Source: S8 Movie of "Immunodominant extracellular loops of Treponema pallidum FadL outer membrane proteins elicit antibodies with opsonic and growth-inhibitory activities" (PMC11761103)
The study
The authors immunise rabbits and mice with extracellular loops of Treponema pallidum outer membrane proteins displayed on a protein scaffold. They test what the resulting sera, and sera from infected animals, do to live spirochetes. One test grows T. pallidum with Sf1Ep cottontail rabbit epithelial cells in TpCM-2 medium under low oxygen, with heat-inactivated serum added.

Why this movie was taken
It belongs to a set comparing mouse sera. Here T. pallidum (Nichols strain) was incubated for seven days with 5% pooled, heat-inactivated mouse antiserum against Tpp17, a periplasmic lipoprotein; this is one of the control sera. After culture, spirochetes were collected and viewed live. It is a single-panel darkfield recording: there is no fluorescent marker, and anything that scatters light appears bright on black. The paper does not say whether the sample shown is the supernatant or the trypsin-released fraction. Frame interval and scale are not given, and no clock is printed.

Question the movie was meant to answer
What are the number, appearance and motility of the spirochetes after seven days with this serum, and what else is in the sample?

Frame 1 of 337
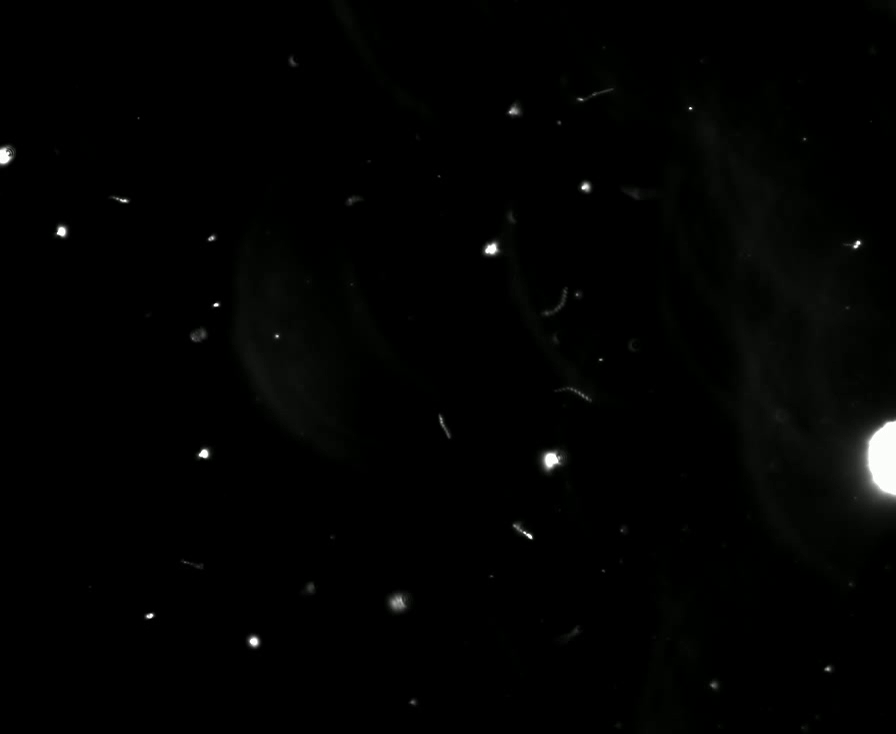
Treponema pallidum is a thin helical bacterium that swims by rotating flagella housed in its periplasm, between the cell cylinder and a fragile outer membrane. As the motors turn, the whole body rolls, undulates and flexes. In this culture, the rabbit epithelial cells support treponemal growth. Tpp17 is a lipoprotein held beneath the outer membrane, so antibodies against it should have little to bind on an intact spirochete, and heat-inactivation has removed the serum's complement activity. The control asks whether spirochetes still look and move normally after seven days in a serum that should not reach its target.

At this moment roughly ten spirochetes lie in or near focus, well separated rather than clumped. Several keep their coils, seen as evenly spaced beads of scattered light where each turn of the helix passes through focus; some are straight and others gently curved, which fits a flexible, intact cell. The compact bright particles among them are probably debris from host cells or medium, and the very large scatterer at the edge may be a rabbit cell or a fragment of one. Intact shape does not prove viability: a single frame cannot show motility, and one field cannot establish growth without the comparison sera.

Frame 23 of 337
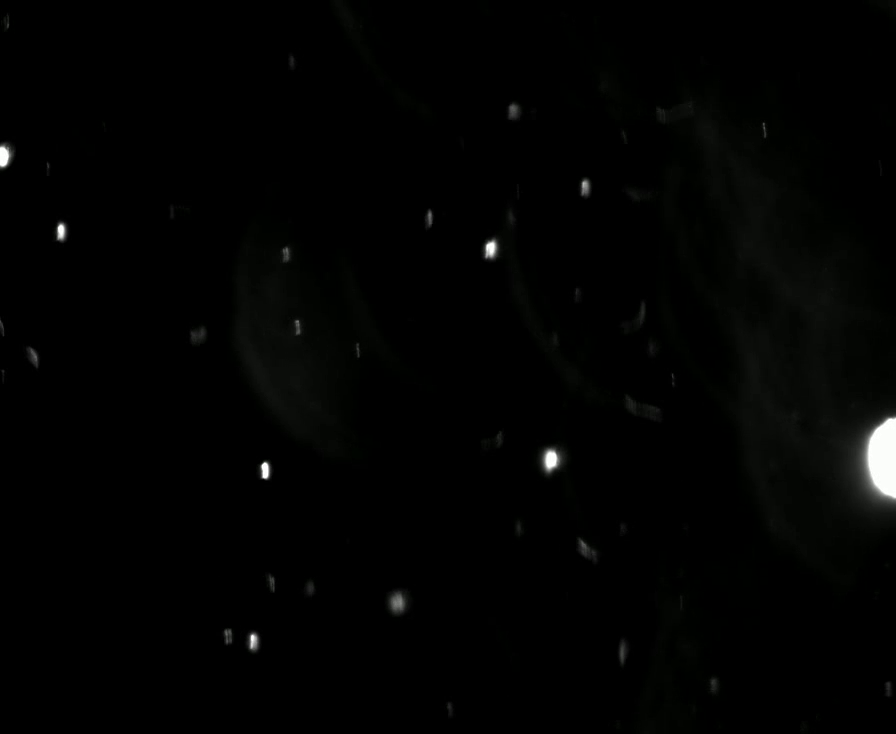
The spirochetes are being carried by flow in the fluid while some bend and turn. Most travel the same way as the free particles and over a similar distance, so this shared drift is not swimming. Other particles hold their place, which suggests they are stuck to the glass.

Motility has to be judged from what each cell does on top of the drift. The coiled cell upstream of the large scatterer is the clearest: it goes from arched to sagging, back to arched and to sagging again, with its coils visible throughout. Repeated reversal along a nearly constant axis is what periplasmic flagella would produce by rolling a bent cell cylinder. One spirochete near the middle swings from one tilt, through upright, to the opposite tilt, and curves as it goes, while another foreshortens almost to a point, as if turning end-on. Shear or Brownian tumbling of a curved, passive cell could explain single swings more easily than the repeated reversals, so activity is likely but unproven. The final streaking affects stuck particles too, so it is a jolt, not cell movement.

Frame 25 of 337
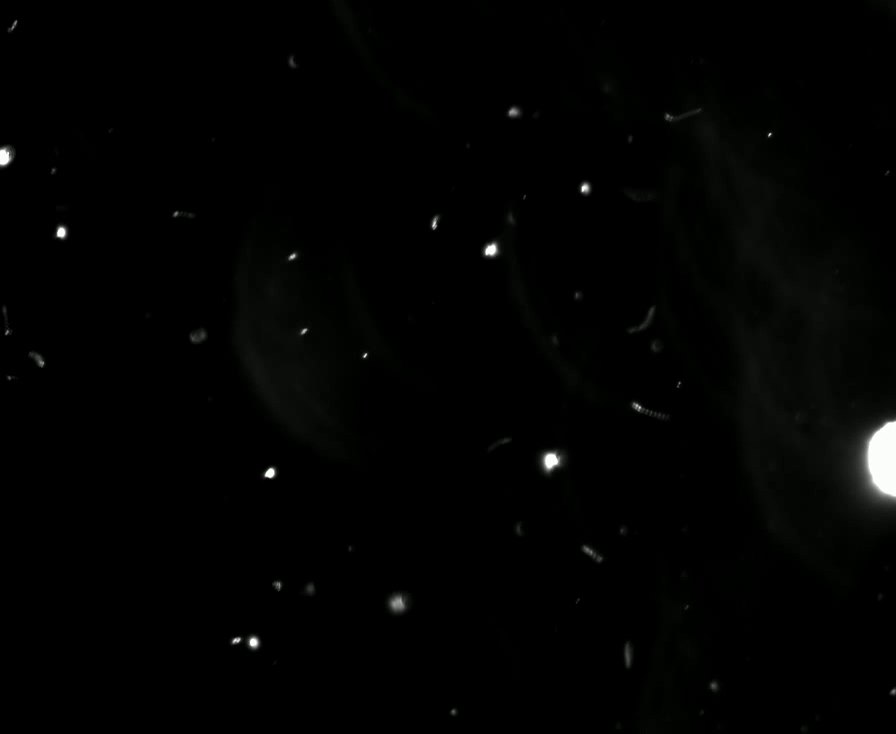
The spirochetes come through the jolt with their helices intact and keep drifting with the fluid. Once the streaking clears, the cell nearest the large scatterer shows a row of evenly spaced coils along a gently curved body, so its cell cylinder still holds a regular wave. It moves about as far as the loose particles, while the stuck ones return to their places, so no swimming progress stands out from the flow.

Small changes of shape do appear. A faint cell below the centre goes from a short, straight segment to a shallow arc, and the bent cell above the coiled one opens its curve slightly. Flagella turning in the periplasm could flex the bodies this way, but rolling or a shift through focus could do the same over so short a time. Preserved coils fit a serum that leaves the outer membrane undisturbed, though they do not show membrane integrity directly, and motility remains likely rather than proven.

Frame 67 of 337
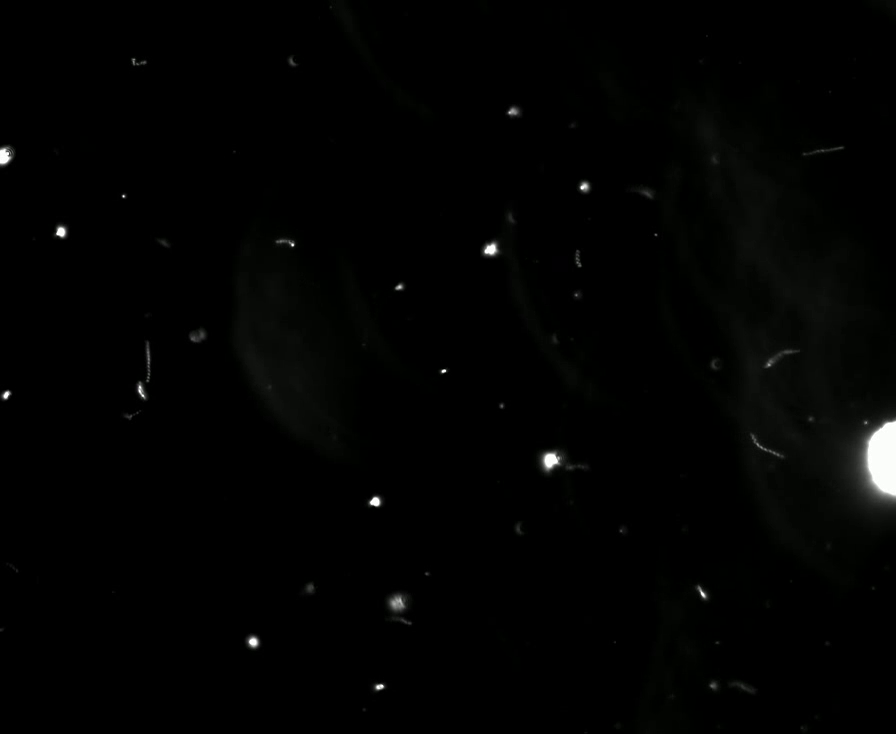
Several spirochetes keep changing shape while a steady flow carries them, which strengthens the case that these are live, flexing cells. The cell farthest up and toward the large scatterer goes from a shallow V to straight, arches the opposite way, then straightens again, while advancing about as far as a nearby loose particle. The coiled cell beside the large scatterer also reverses its curve. Flagella turning in the periplasm would probably bend and roll the body this way, though a passive curved cell rolling in the flow could show the same reversals.

Another cell shortens to a compact bright spot, then reappears as a beaded arc with its brighter end leading, so it has pivoted through an end-on view rather than lost its helix. A long, evenly coiled cell swings upright and comes to overlap a shorter curved one; they may simply lie at different depths, so this is not evidence of clumping. None clearly outruns the flow, so directed swimming remains unshown.

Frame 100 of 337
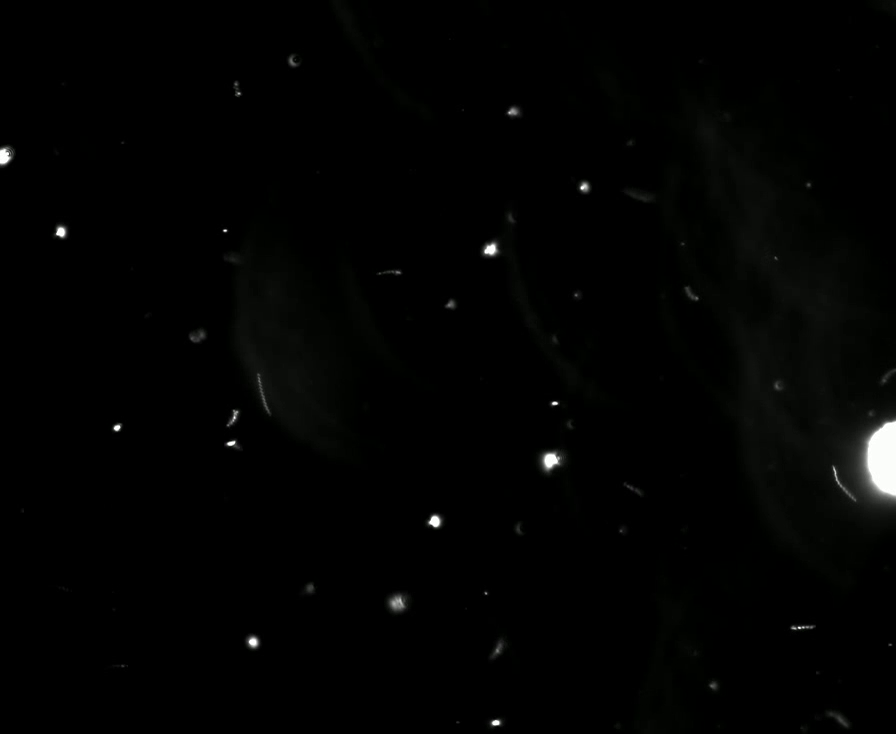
Spirochetes drifting in the same flow reverse their bends at different rates, which favours rolling or bending by the cells themselves. The coiled cell beside the large scatterer reverses its curve twice, from sagging to arched and back. Meanwhile, the long cell on the opposite side bows gently to one side, then the other, then back, with little change in tilt. Its bow is shallow, only a few per cent of its length, so it is easily taken for a stiff rod. Probably the flagella are turning in both cells, though differences in length, depth and local shear could also contribute to the contrast.

The long cell has now pulled clear of its shorter curved neighbour, so their overlap was a passing one and not antibody-driven clumping. It keeps pace with the faster free particles, so the separation probably reflects faster flow at its depth. Another cell, lower in the field, opens from a nearly end-on spot into a straight, evenly beaded rod, showing its helix is intact. No cell makes headway beyond the flow, which is unsurprising, since in other work T. pallidum swims at only about 2 µm/s in liquid, the slowest of the spirochetes compared (PMC7225975).

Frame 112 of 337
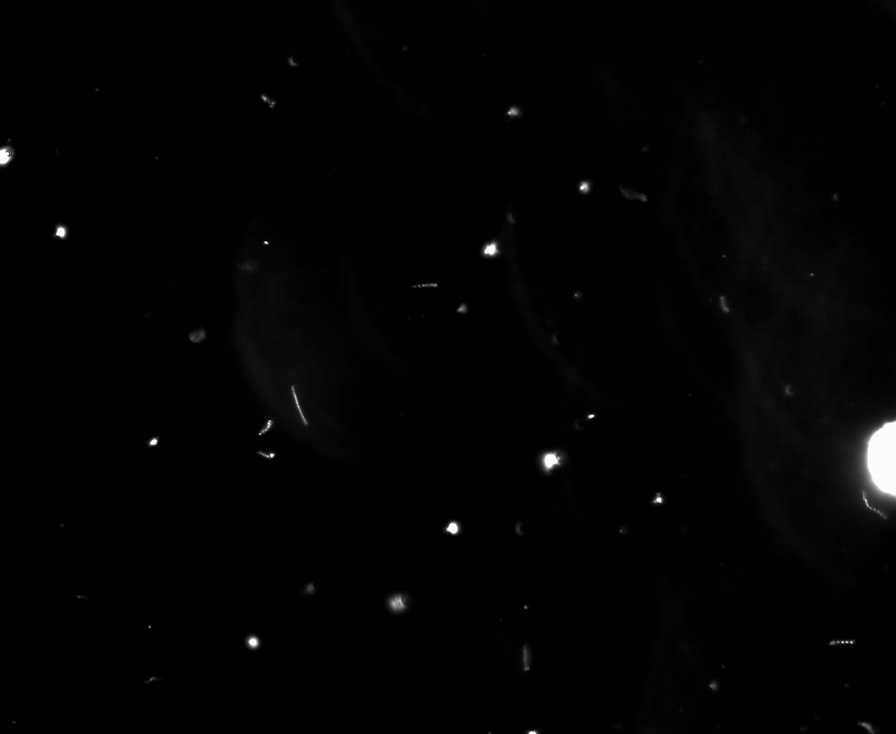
A spirochete now gives the best evidence so far for self-generated movement. The faint, slightly out-of-focus cell just beyond the upper cluster of stuck particles stays in place while neighbours are swept past, so it is probably tethered to the glass or to material on it. It nevertheless goes from nearly straight to bent, straightens, then becomes wavy. Because it is not tumbling along with the fluid, flagella turning in its periplasm are the likelier cause, although flow could still wag a loosely held cell.

Among the drifting cells, the long one remains nearly straight with only a brief, slight curve, while the coiled cell beside the large scatterer keeps bending and ends hooked. Another, below the centre, shortens from a beaded rod to a bright spot, probably by pivoting end-on. The evenly beaded rod low in the field keeps its coils. These cells still travel about as far as nearby free particles, so flexing is supported but swimming headway is not.

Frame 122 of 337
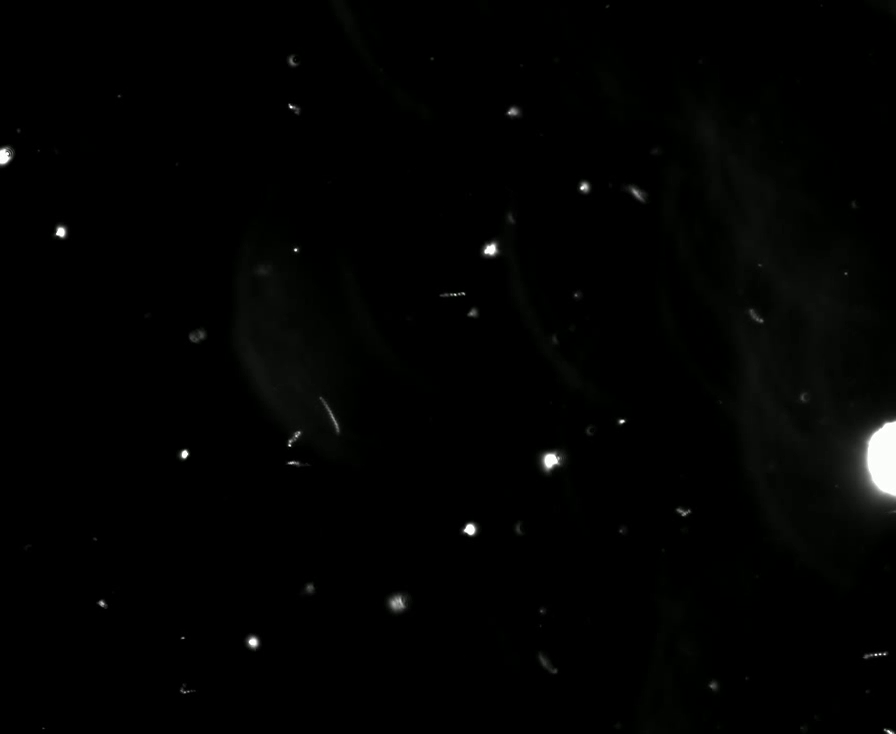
Two neighbouring spirochetes now serve as a natural comparison, and the difference between them favours movement generated by the cells. They drift together, less than about two body lengths apart, so if they lie at similar depth they feel nearly the same flow. The upper one keeps its tilt and beads, while the lower one goes from a shallow hook to a clear V, then flattens, with the brighter end switching sides. Periplasmic flagella could be bending this cell or rolling a body that is already bent; a stiff, bent cell turned by the flow would also look V-shaped and then straight.

The cell thought to be tethered still holds its place, changing from wavy to compact and bright, then to a short tilted rod, which strengthens the case for attachment and activity. The long cell bows one way near the middle of the interval and the opposite way at the end, at almost the same tilt, so it too is rolling or flexing; the beaded rods stay straight with intact helices. The coiled cell beside the large scatterer straightens and is carried out of view. No drifting cell outruns nearby particles.

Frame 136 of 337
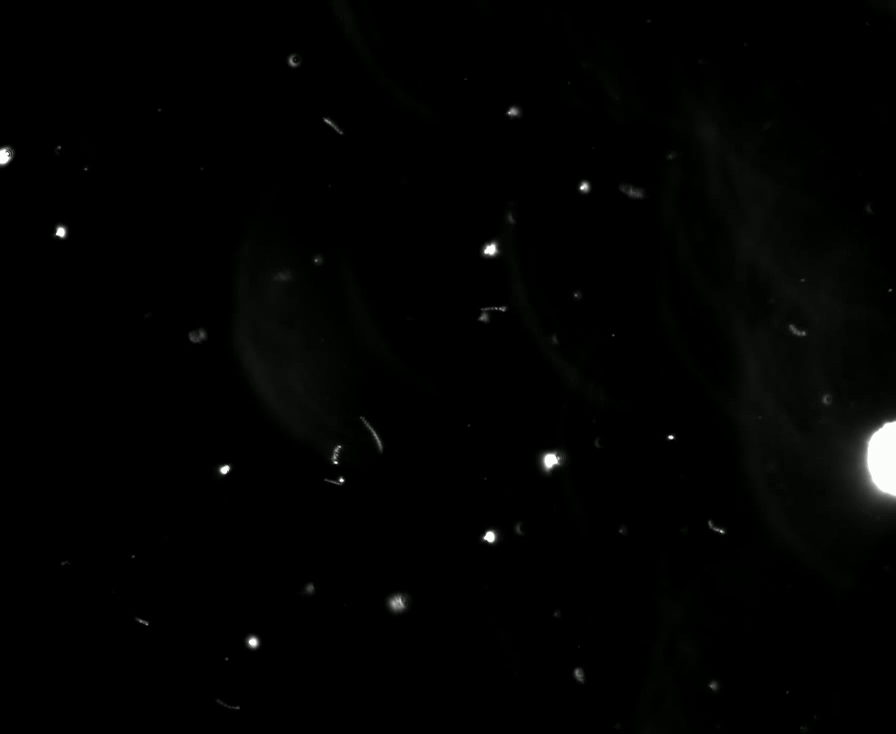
The long spirochete keeps reversing its bow. It goes from a slight curve to straight, bows the opposite way, straightens, then curves in the original direction, a full cycle in about 15 frames, while its tilt barely changes. Tumbling end over end would have swung the whole axis, so the flagella are probably rolling or undulating the body. A bent passive cell spinning about its long axis remains possible.

A short cell between the tethered cell and the large scatterer flips its hook from one side to the other faster still, every four or five frames. Cells in the same drift thus turn at very different rates, which flow alone would not readily cause. The lower member of the drifting pair arches into a caret, then flattens with its bright end now on the opposite side, while the beaded cell above only turns nearly upright. The straight rod near the upper cluster kinks briefly and recovers, its coils intact.

That rod also overtakes a slow particle, but faster particles keep pace with it, so flow explains its advance. The tethered cell stays put, now blurred. The cells still show flexing without demonstrable swimming.

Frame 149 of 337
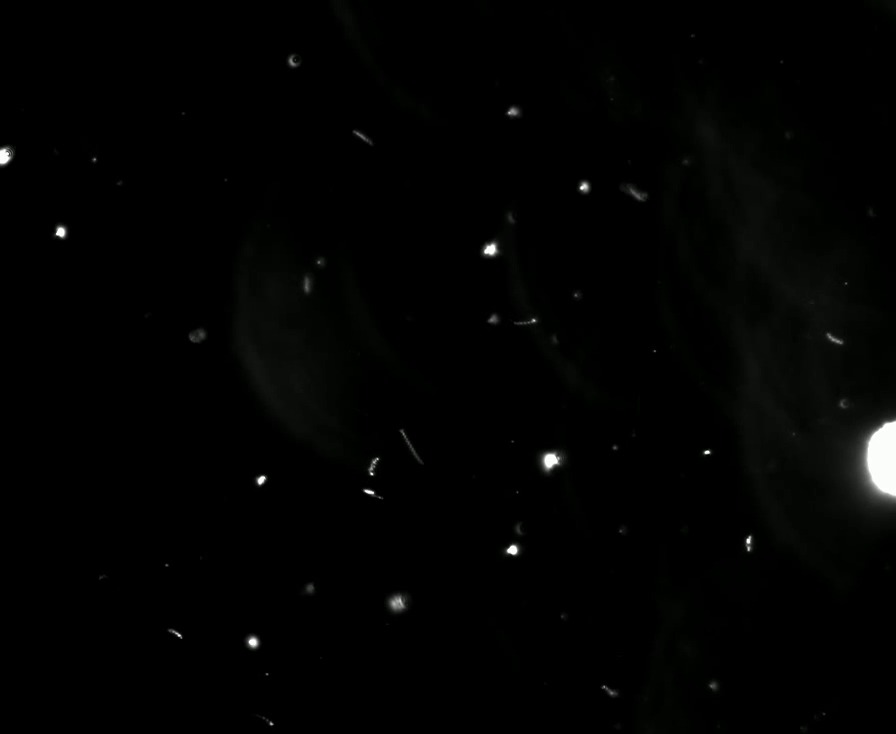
The bent spirochete just below the beaded one now looks like a body rolling through a repeated cycle. It opens from nearly flat into a V, then flattens again as its brighter end passes from the leading to the trailing side. Earlier it went from V to flat, to caret, to flat, so a bent cell turning about its long axis would explain the whole sequence without active bending. Periplasmic flagella probably drive this roll, but shear could turn a passive bent cell too. Its beaded neighbour keeps its coils and turns only slightly. The long cell straightens from its curve and bows gently the other way, and the short cell toward the large scatterer still flips its hook every four or five frames, so each cell keeps its own pace.

Nearer the large scatterer, another cell shortens from a wavy rod to an upright pair of bright spots, probably by pivoting or folding. The tethered cell holds its place while fading and sharpening as a short tilted rod. The straight rod leaves its slow particle behind, but faster particles still match it, so swimming headway remains unshown.

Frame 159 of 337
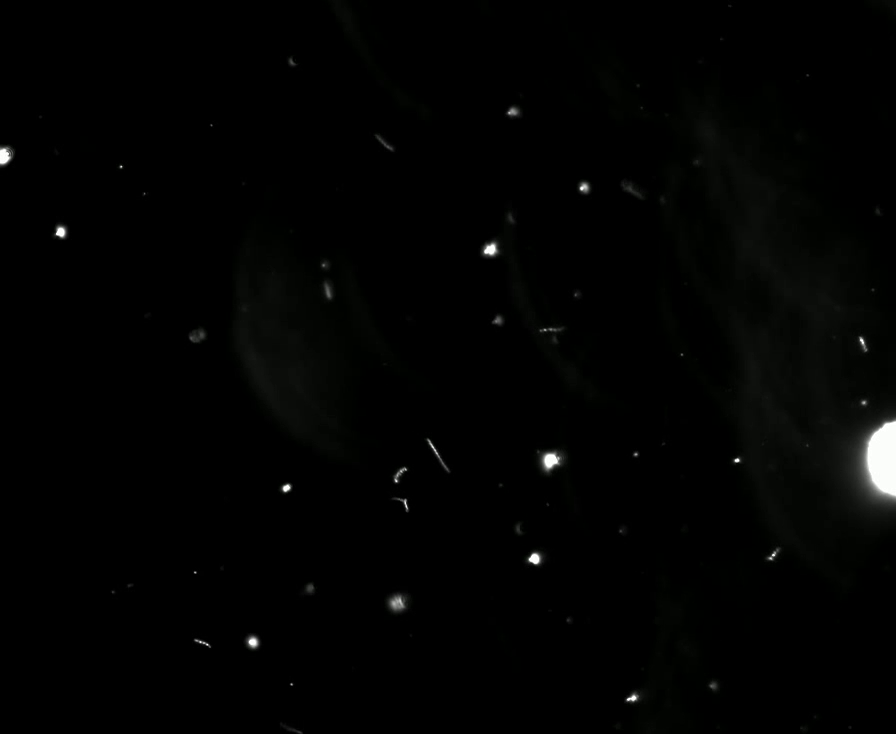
The bent spirochete below the beaded one rolls its elbow over again, about 13 frames after the last turnover. It goes from nearly flat to a shallow arch, then to a sharp elbow with its leading limb turned down, the opposite side to its earlier V. The elbow dims and sharpens but does not open fully, as expected while the bend faces sideways between two passes edge-on. Periplasmic flagella probably drive the roll; a passive bent cell turning in shear could give the same views. Its neighbour, which had barely turned before, now leans over and shows a clear arc with its coils still visible.

Nearer the large scatterer, the cell that had shortened to two bright spots reopens as a tilted, beaded rod, so that shortening was temporary and its helix survived. The long cell bows slightly, then straightens at almost the same tilt. The tethered cell stays put but dims and changes outline. The drifting cells advance about as far as nearby particles, so flexing continues without demonstrable swimming.

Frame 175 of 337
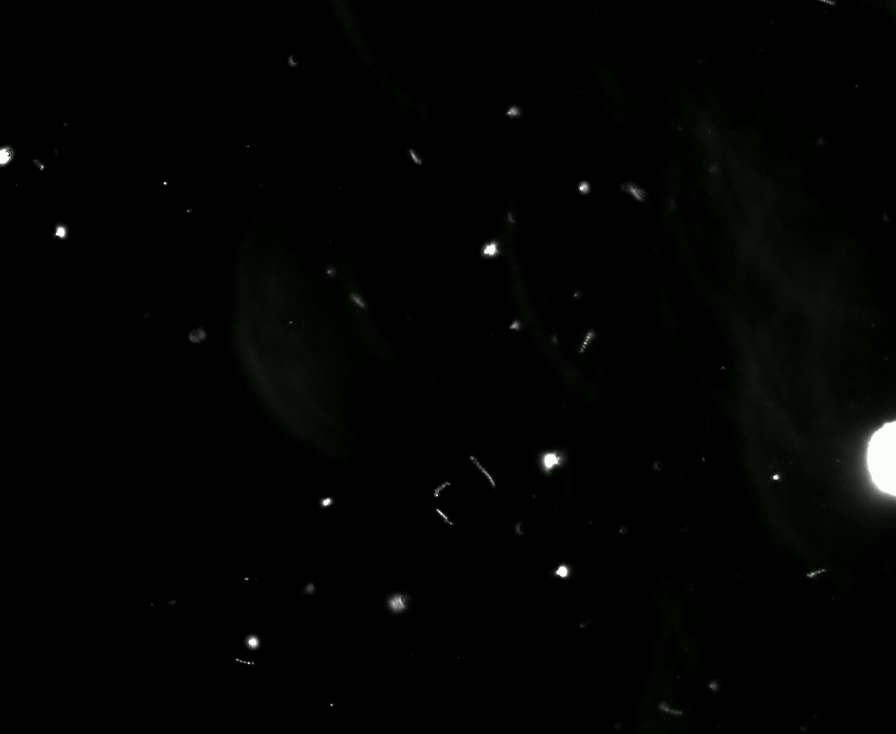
The bent spirochete below its arched neighbour reverses its bend again, on the same schedule, which supports rolling about its long axis. Its elbow flattens, reappears on the opposite side of the body, then opens into a nearly straight, tilted rod, as a bent cell turning about its long axis would look. The neighbour keeps its coils and the same direction of arc throughout. If both lie at similar depth, shared flow alone does not readily explain the difference, so periplasmic flagella probably drive the roll, although differently shaped passive cells could also diverge.

The long cell bows, straightens and bows again at nearly constant tilt. Near the upper cluster, a beaded rod passes a stuck particle, swings from flat to steep and briefly hooks at one end; active bending or contact could cause this. Low in the field, a compact bright spot opens into a curved spirochete. The tethered cell holds its place, and drifting cells still keep pace with particles.

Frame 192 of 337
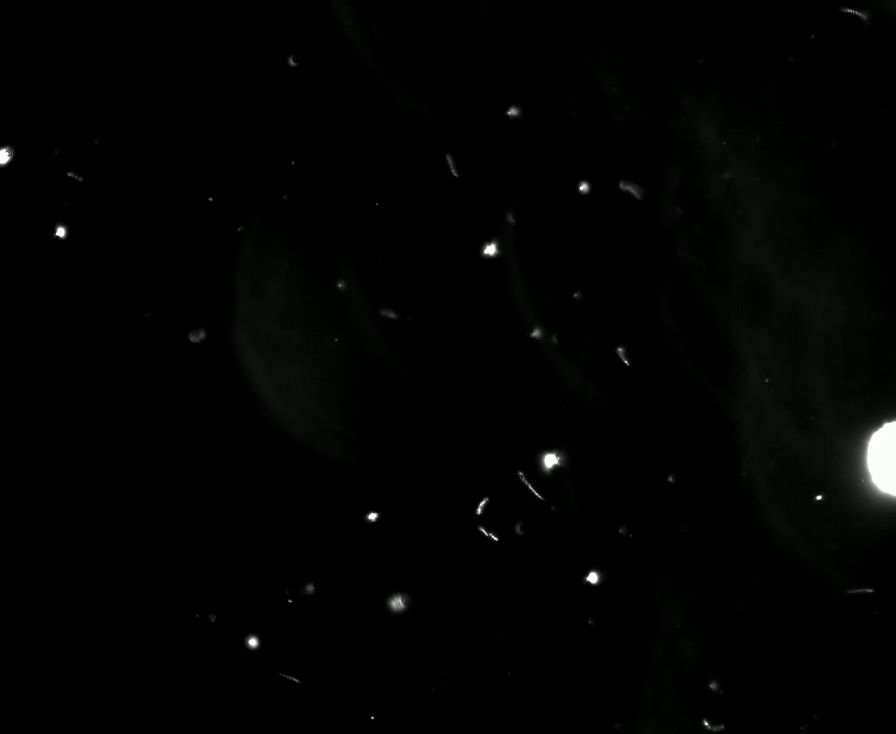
The bent spirochete below its arched neighbour goes through its elbow again, which strengthens the case for a body rolling in a repeating cycle. From a nearly straight, tilted rod it folds to almost a right angle with its leading limb down, then opens again. This elbow points the same way as the one before the last reversal, as expected if a fixed bend keeps coming round. Periplasmic flagella counter-rotating the cell cylinder probably drive the roll, but shear could also turn a passive bent cell periodically. The neighbour keeps its arc on the same side and only turns more upright, while the long cell stays almost straight with its beads visible.

The beaded rod past the upper cluster swings steadily through upright to the opposite tilt without hooking again. Another cell shrinks to a faint spot and reopens as a rod, probably after pivoting end-on. The tethered cell holds its place but shortens, straightens and curves, so it remains the stronger evidence of activity. Drifting cells still only match nearby particles.

